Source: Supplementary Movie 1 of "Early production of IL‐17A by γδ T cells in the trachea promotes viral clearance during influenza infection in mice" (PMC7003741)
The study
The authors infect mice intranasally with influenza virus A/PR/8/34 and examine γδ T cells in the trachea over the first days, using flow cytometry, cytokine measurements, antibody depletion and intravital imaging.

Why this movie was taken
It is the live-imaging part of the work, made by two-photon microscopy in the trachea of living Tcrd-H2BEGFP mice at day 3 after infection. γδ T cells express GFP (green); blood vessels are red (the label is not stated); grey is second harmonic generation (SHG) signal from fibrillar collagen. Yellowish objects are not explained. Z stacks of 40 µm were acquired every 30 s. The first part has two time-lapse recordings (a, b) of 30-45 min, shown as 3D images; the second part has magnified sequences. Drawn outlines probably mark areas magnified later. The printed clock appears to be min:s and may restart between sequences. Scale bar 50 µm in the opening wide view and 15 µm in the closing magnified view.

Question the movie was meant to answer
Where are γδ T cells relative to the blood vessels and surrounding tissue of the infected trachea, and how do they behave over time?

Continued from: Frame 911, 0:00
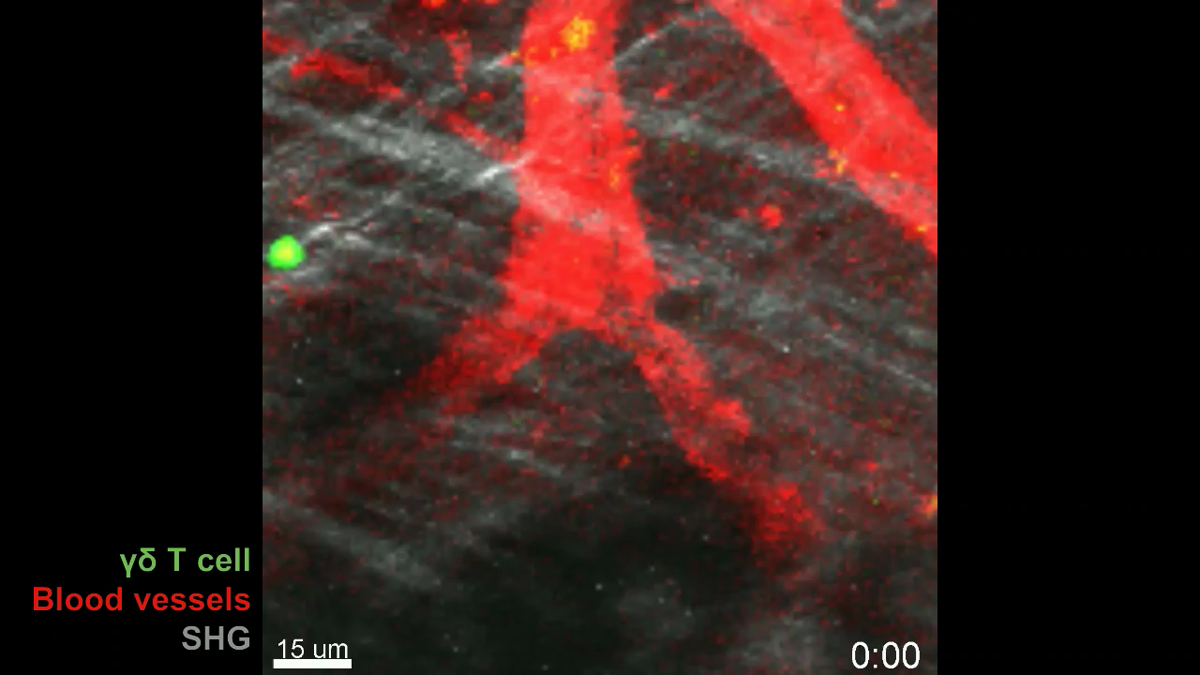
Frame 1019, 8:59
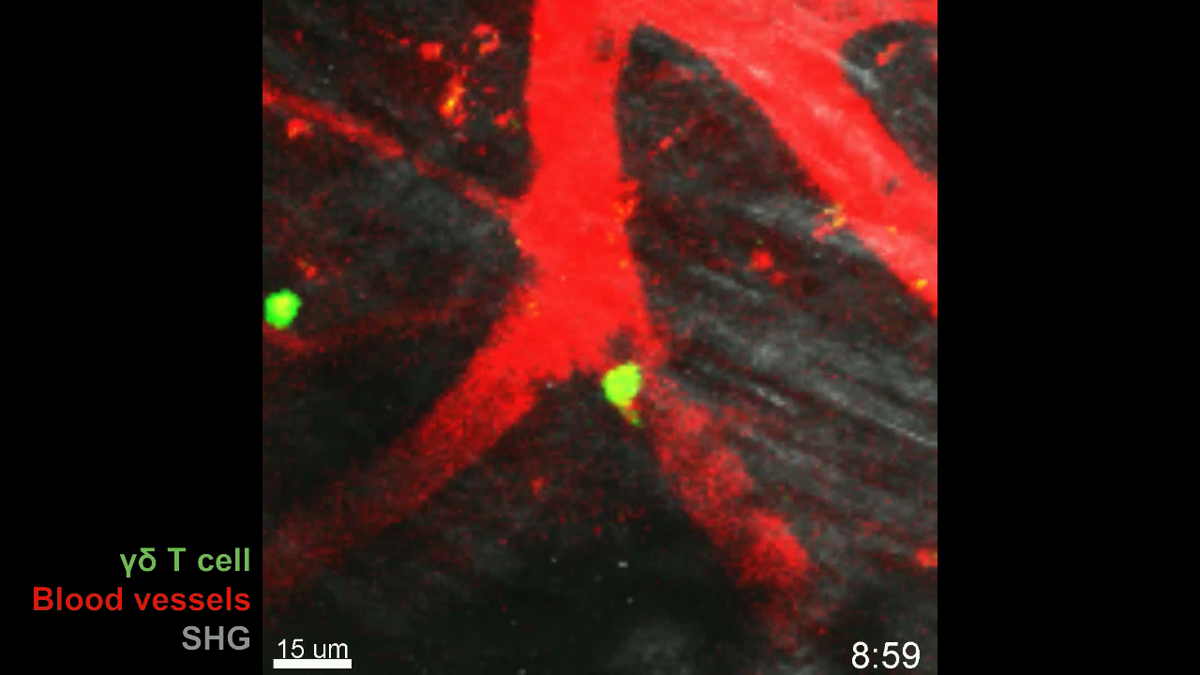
The γδ T cell arrives at the fork through the blood, supporting the earlier sequence of capture, arrest and attempted exit. From 3:00 to 3:59 a dim nucleus sits almost still beyond the far end of one arm; at 4:29 six GFP bodies line about 35 µm of that arm up to the junction; by 4:59 only one rounded nucleus remains, at the crotch. The row is probably one cell caught repeatedly as the stack was built, rolling at 1 µm/s or more. In inflamed venules, selectins slow cells this way before integrins arrest them. The dim nucleus may be the same cell, held briefly and then released. A convoy, with one cell stopping, could look the same. Arrival from the arm favours flow into the stem, as in a venule.

The nucleus then holds its place, but by 7:29 a small GFP lobe projects into the crotch and persists faintly at 8:59, perhaps chromatin entering a tight gap in the wall. Most of the nucleus still overlaps the vessel edge, so any crossing is incomplete.

The interstitial cell moves only with the tissue.

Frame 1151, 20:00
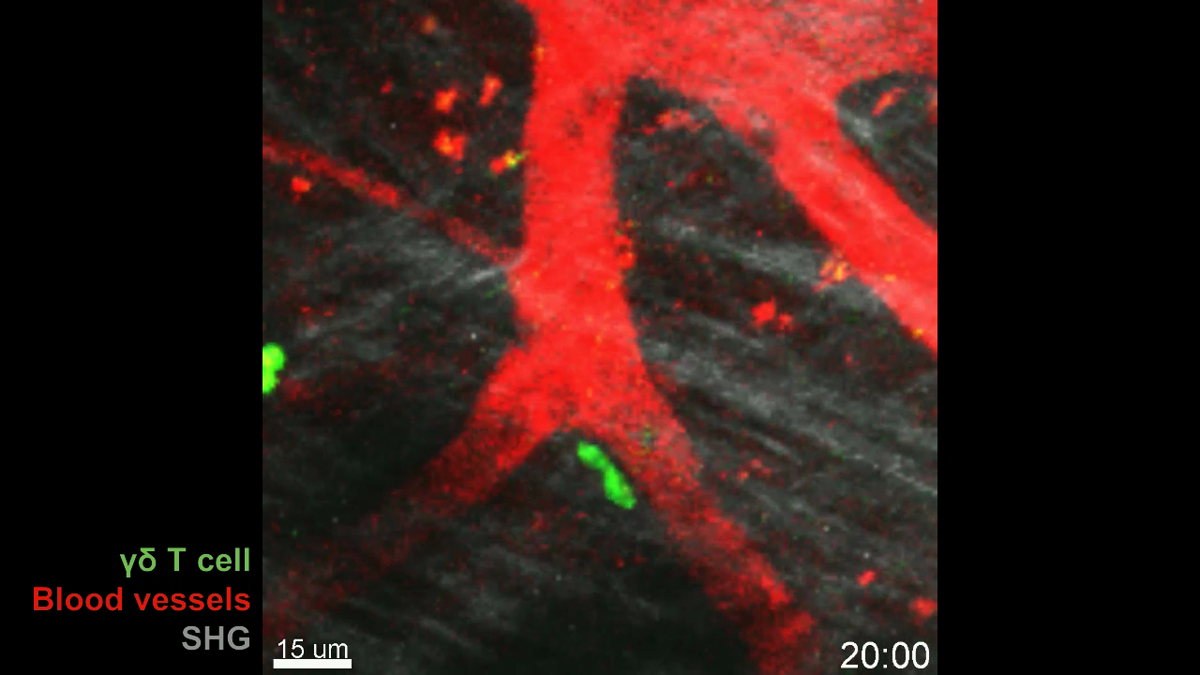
The γδ T cell completes its apparent exit from the blood, moving most of its nucleus through the venule wall in about 3 minutes. Almost all the GFP still overlaps the vessel label at 9:30. At 11:00 the nucleus is a dumbbell, with about half its area in a GFP-only lobe outside; by 12:30 all the GFP lies in the crotch. The total area changes little, from roughly 50 to 60 µm², so growth of the outer lobe at the inner one's expense fits a single nucleus squeezed through a narrow opening, and weakens the two-nuclei and outer-surface alternatives. Actomyosin contraction probably drives the chromatin through. T cells crossing lymph node venule endothelium take about 1.5 minutes (PMC9715433), so this crossing is rather slow but similar in kind. No plume of vessel label spreads from the site, so the endothelium probably stays sealed around the cell.

The nucleus is broad and irregular at 12:30, but by 13:30 has stretched to about 15 µm along one arm, and then barely moves relative to the vessel until 20:00. Crossing is thus quick and lingering longer; its alignment supports confinement in a perivascular sleeve.

A nucleus in the neighbouring vessel at 11:00 is gone by 12:30, as expected of brief contact or passage in blood.

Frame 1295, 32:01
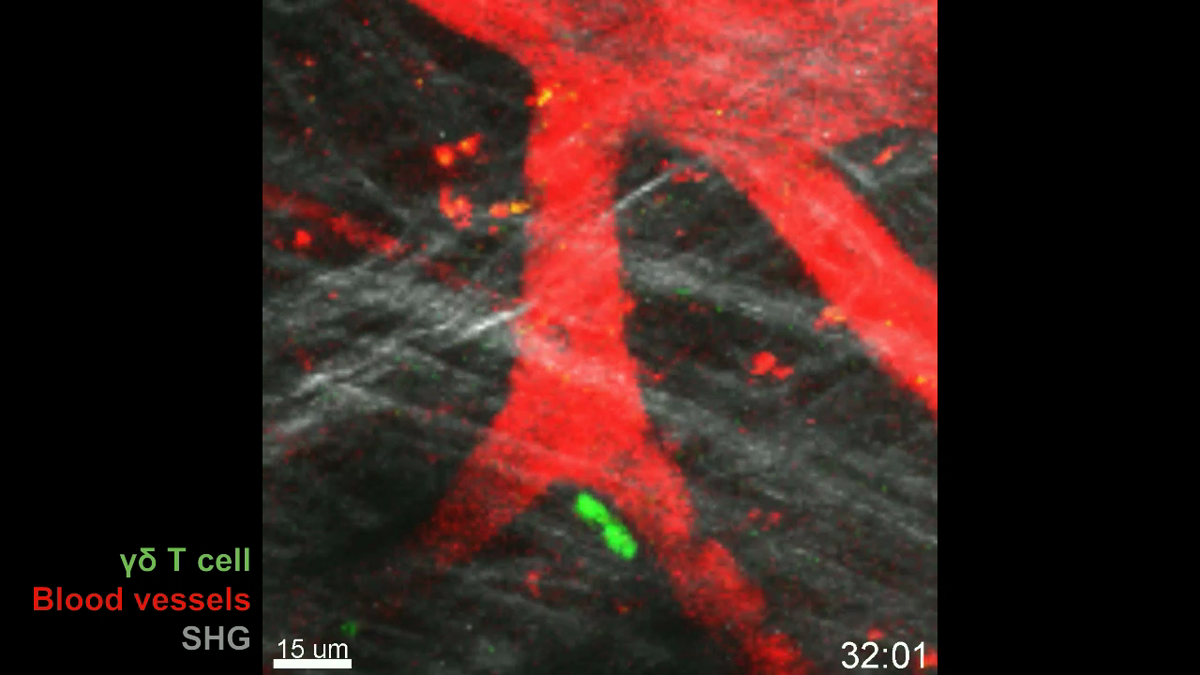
The γδ T cell that apparently left the blood now stays in its perivascular niche. Its nucleus and the fork drift together by about 10 µm, while it remains beaded, roughly 15 µm long and aligned with the arm. The nucleus does not round up or enter the collagen during these 12 minutes, so emigration seems to pause after the wall is crossed. Basement membrane, pericytes or adhesion may hold the cell there.

The interstitial γδ T cell beyond the opposite arm behaves very differently. After long holding its place, its nucleus moves about 30 µm through collagen-poor tissue between 20:00 and 22:00, seen in every frame, and leaves the view by 23:30. About 15 µm/min suits fast amoeboid migration, so a resting tissue cell can start to patrol within minutes.

The blood side stays active too: a dim nucleus creeps at the stem's margin from about 21 to 23 min and then is gone, and another overlaps the neighbouring vessel at 26:30 only. Small irregular vessel-channel and mixed-signal bodies instead keep their places in the tissue. These are probably resident phagocytes or autofluorescent cells, so mixed signal alone does not identify a circulating γδ T cell.

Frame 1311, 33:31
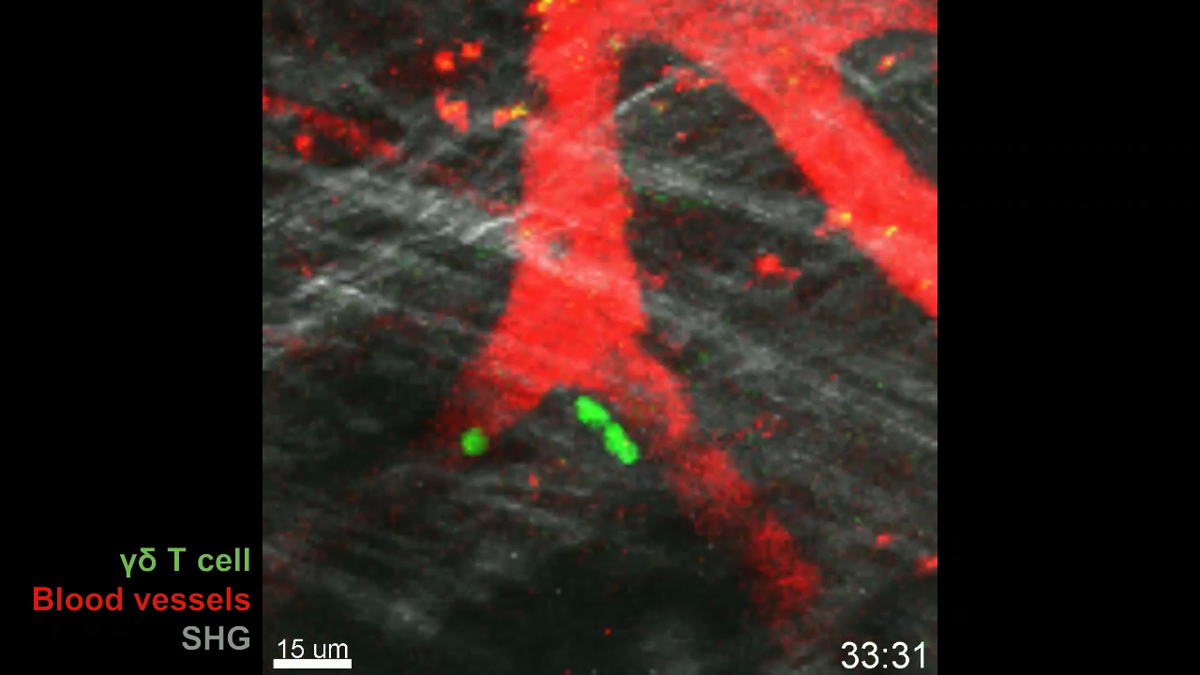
A second γδ T cell is travelling along the fork's other arm towards the junction, probably by crawling on the endothelium. Its dim nucleus is already visible beyond the labelled end of the arm at 32:01. Measured against the fork, it advances about 6, 9 and then 15 µm in successive 30 s steps. By 33:31 it is brighter, rounded and overlapping the arm's margin.

This orderly approach weakens the idea of unrelated cells seen in turn. Speeds of roughly 10 to 30 µm/min are far below blood flow and suit fast integrin-based crawling; loosening adhesion could explain the acceleration. The vessel label fades where the track begins, so early movement along the outer wall remains possible. Brightening probably reflects the cell rising into better-imaged depth, not new reporter expression.

The first cell keeps its beaded nucleus in the crotch, moving only with the drifting tissue, so its neighbour's approach has no visible effect on it.

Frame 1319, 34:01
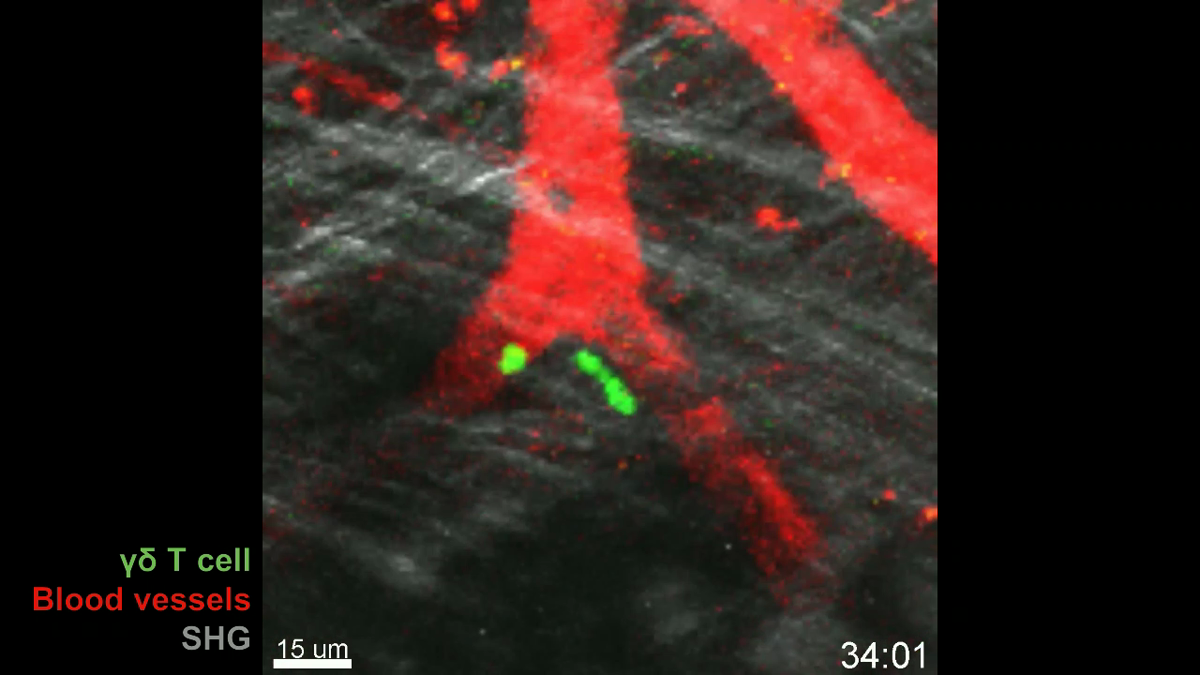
The second γδ T cell keeps advancing along the fork's arm but no longer accelerates. Measured against the drifting vessel, its nucleus moves about 10 µm towards the junction in this 30 s step, roughly 20 µm/min, after about 15 µm in the step before. The earlier idea that adhesion was progressively loosening therefore loses support; uneven crawling, perhaps with the cell gripping the endothelium more firmly near the junction, fits as well.

The nucleus now overlaps the vessel label at the arm's inner margin, about 10 µm from the crotch. That favours crawling inside the vessel, although a cell on the outer wall could project the same way. It remains rounded and about 5 µm across, with no lobe outside the wall, so nothing yet suggests it is crossing.

The first cell stays in the crotch. Its beaded nucleus keeps its length of about 16 µm and its width within the usual small fluctuation, so its hold and confinement look unchanged as its neighbour closes to about 19 µm between centres.

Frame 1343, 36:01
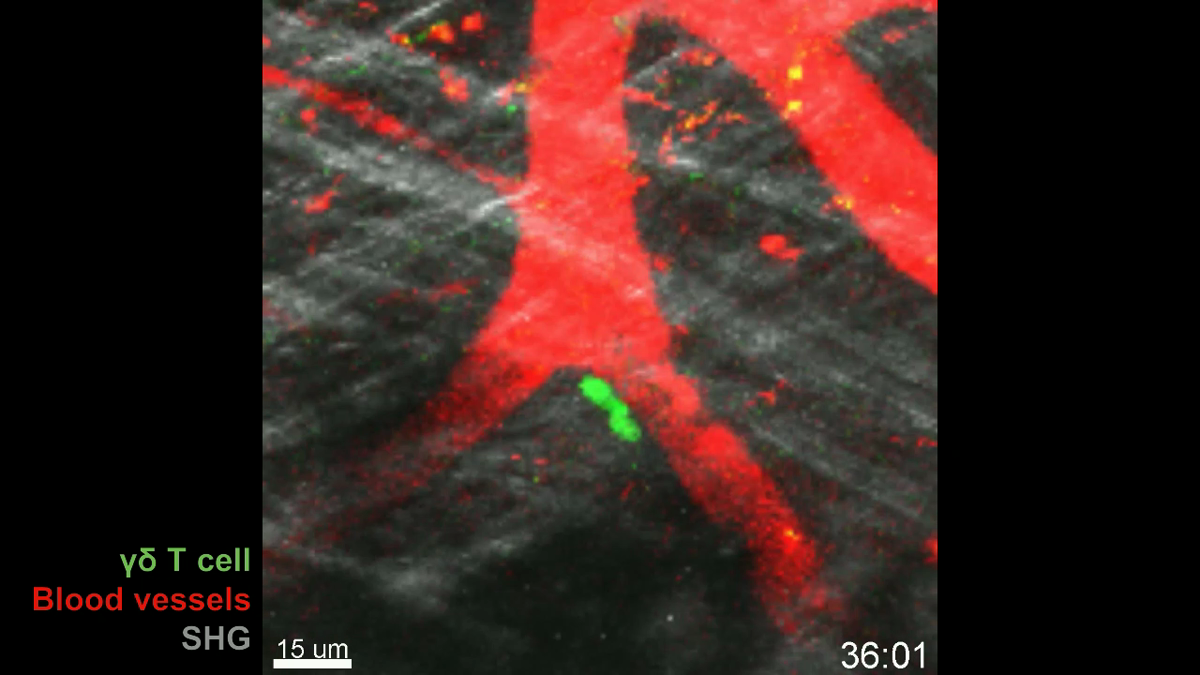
The second γδ T cell reaches the base of the stem, brakes and disappears, probably by releasing its grip on the endothelium and re-entering the flow. Relative to its lodged neighbour, it advances about 9 µm by 34:31 and only 2-3 µm by 35:01. Its rounded nucleus then overlaps strong vessel label, with no lobe outside, supporting crawling inside the lumen rather than exit. By 35:31 it is gone while the first nucleus and the vessel remain visible, so depth loss is possible but less likely.

No row of nuclei marks the lower stem at 35:31. The mixed-signal trail begins only about 75 µm from the fork, at the edge of this view, so it could still record this cell rolling away, but nothing links the two directly.

Imaging depth shifts at the same time, bringing in a branched mixed-signal object between the vessels and two bodies on the neighbouring vessel that then keep their places. The branched shape does not suit a nuclear reporter, so it is probably a phagocyte or autofluorescent cell. The two bodies may be similar wall-associated cells newly in focus, although arrested γδ T cells remain possible.

The first cell's beaded nucleus still holds the crotch.

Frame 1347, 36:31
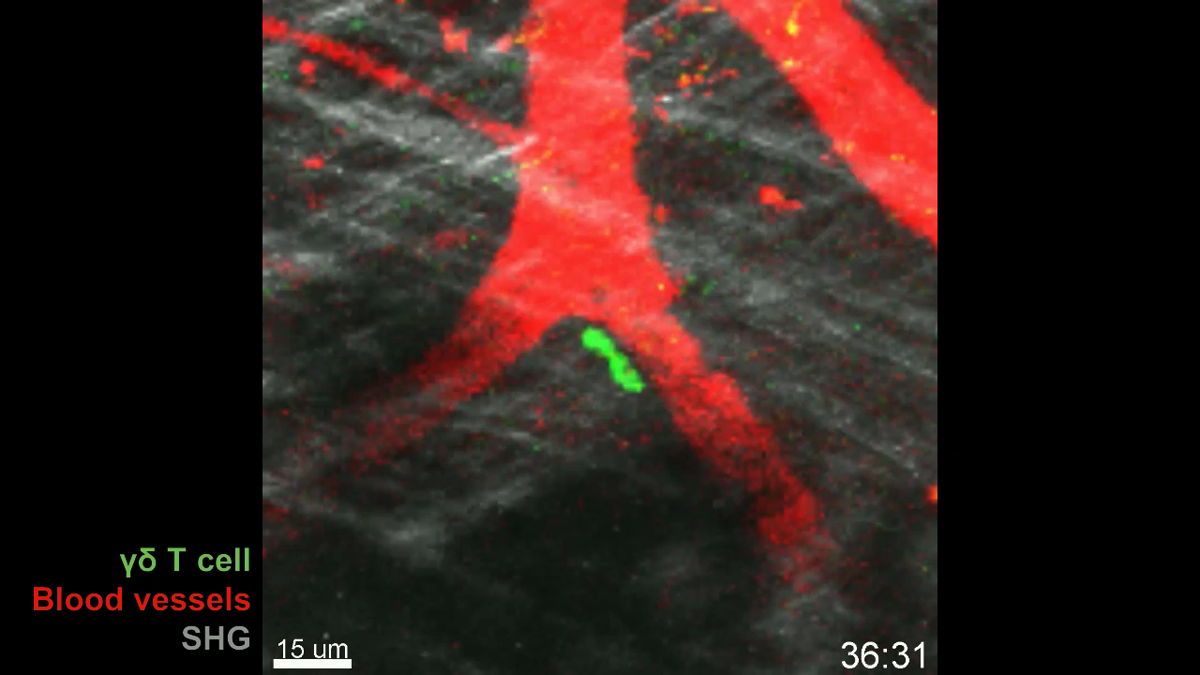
The first γδ T cell holds its perivascular niche, now about 24 minutes after its nucleus appeared to clear the venule wall, roughly eight times as long as the main crossing took. Nucleus and fork shift together by about 9-10 µm, so this is tissue drift rather than crawling. The nucleus remains about 16 µm long and aligned with the arm, with no lasting change in width, so nothing suggests that it is starting to squeeze further or to round up.

The second γδ T cell does not reappear at the stem's base, and the well-labelled lumen there makes release into the blood more likely than a brief loss of focus. Faint GFP specks in the matrix beside the base are too small to count as its nucleus.

In the neighbouring vessel, both mixed-signal bodies keep their places relative to the wall, one dimmer than before. The branched tissue object dims too, suggesting a depth shift rather than release of a cell.

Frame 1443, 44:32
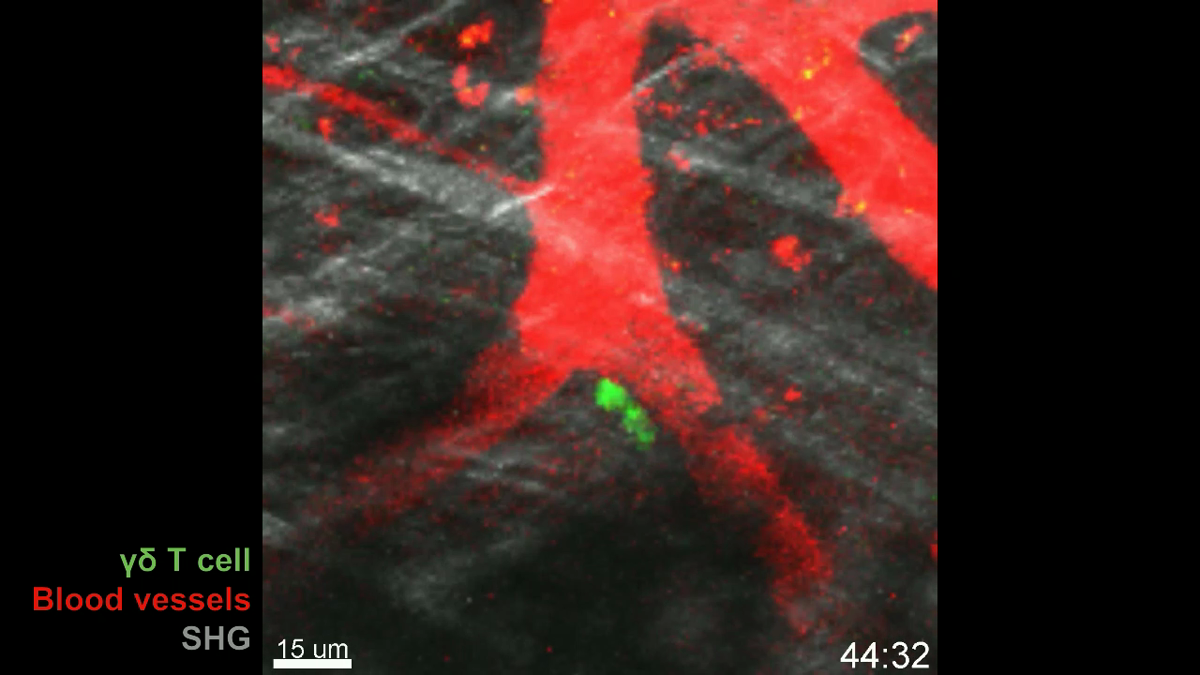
The γδ T cell still has not left its perivascular niche, about 32 minutes after its nucleus appeared to clear the venule wall. Nucleus and fork slide together by roughly 10 µm, and the nucleus remains about 15 µm long and aligned with the arm, so emigration seems to stall outside the endothelium, probably through confinement or adhesion. In lymph node venules T cells stay in the perivascular sleeve for about 20 minutes, but with wide variation and usually while crawling (PMC9715433), so the duration is plausible and the stillness more unusual. By 43:02 the nucleus looks pinched between two lobes, and by 44:32 its lobe away from the crotch is dimmer. The nearby arm fades too, so a depth shift is likelier than chromatin moving between lobes.

Beyond the opposite arm, another γδ T cell nucleus is dimly visible from about 38 min at the edge of view, shifts less than 10 µm by 43:02 and is out of view at 44:32. Slow interstitial movement or changing depth could explain this.

A small mixed-signal patch on the neighbouring vessel moves only with the wall throughout, as it has since the start of this recording. Such permanence fits a perivascular phagocyte or autofluorescent cell rather than an arrested γδ T cell.

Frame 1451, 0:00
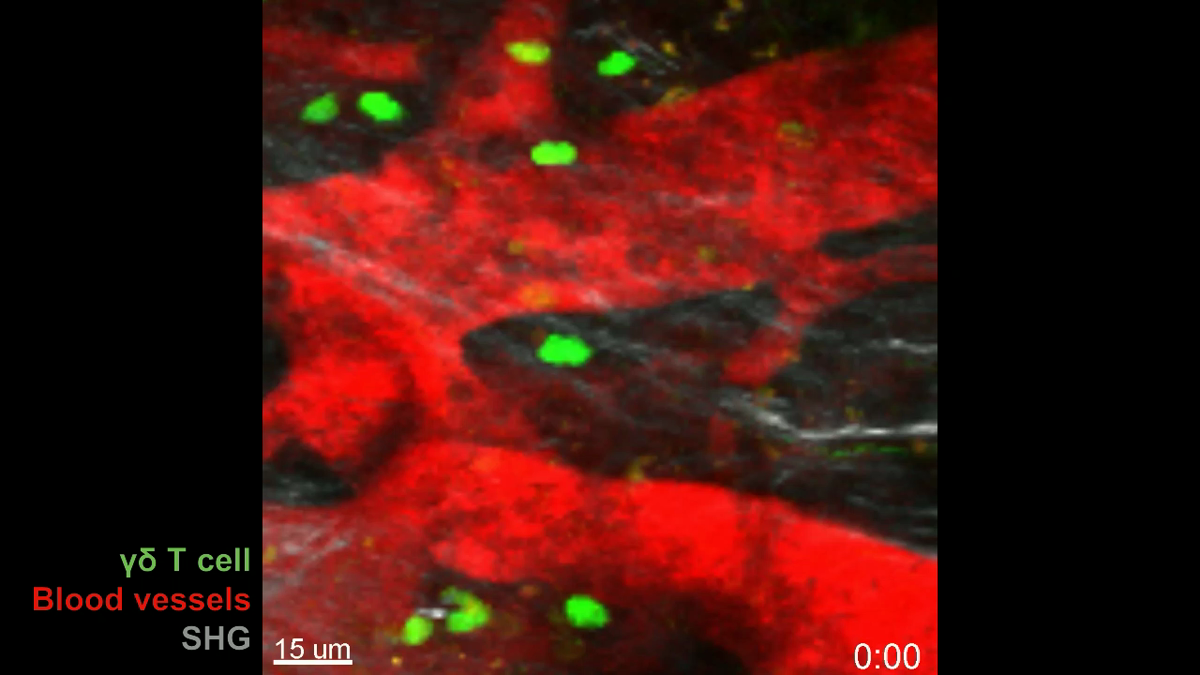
The γδ T cells in this stretch of trachea are mainly interstitial and closely interspersed with wide vessels, a contrast with the lone cell at the fork. The clock has restarted on another site, probably the outlined gap in the first recording, so the fork cell has not vanished or moved.

One γδ T cell sits in the collagen-containing gap, its compact nucleus about 10 by 6 µm and roughly 6 µm from the nearest vessel margin. It looks neither beaded nor stretched along a wall, which suggests a cell under little squeezing in the matrix, though one view cannot tell a resident from an earlier emigrant. About eight other nuclei surround it, two overlapping vessel label and so possibly inside, above or below a vessel. One below the lower vessel is irregular beside a collagen fragment, perhaps deforming as its cell moves, or two overlapping nuclei.

Faint vessel-channel haze in the gap could be leaked label in inflamed tissue, or a capillary at another depth.

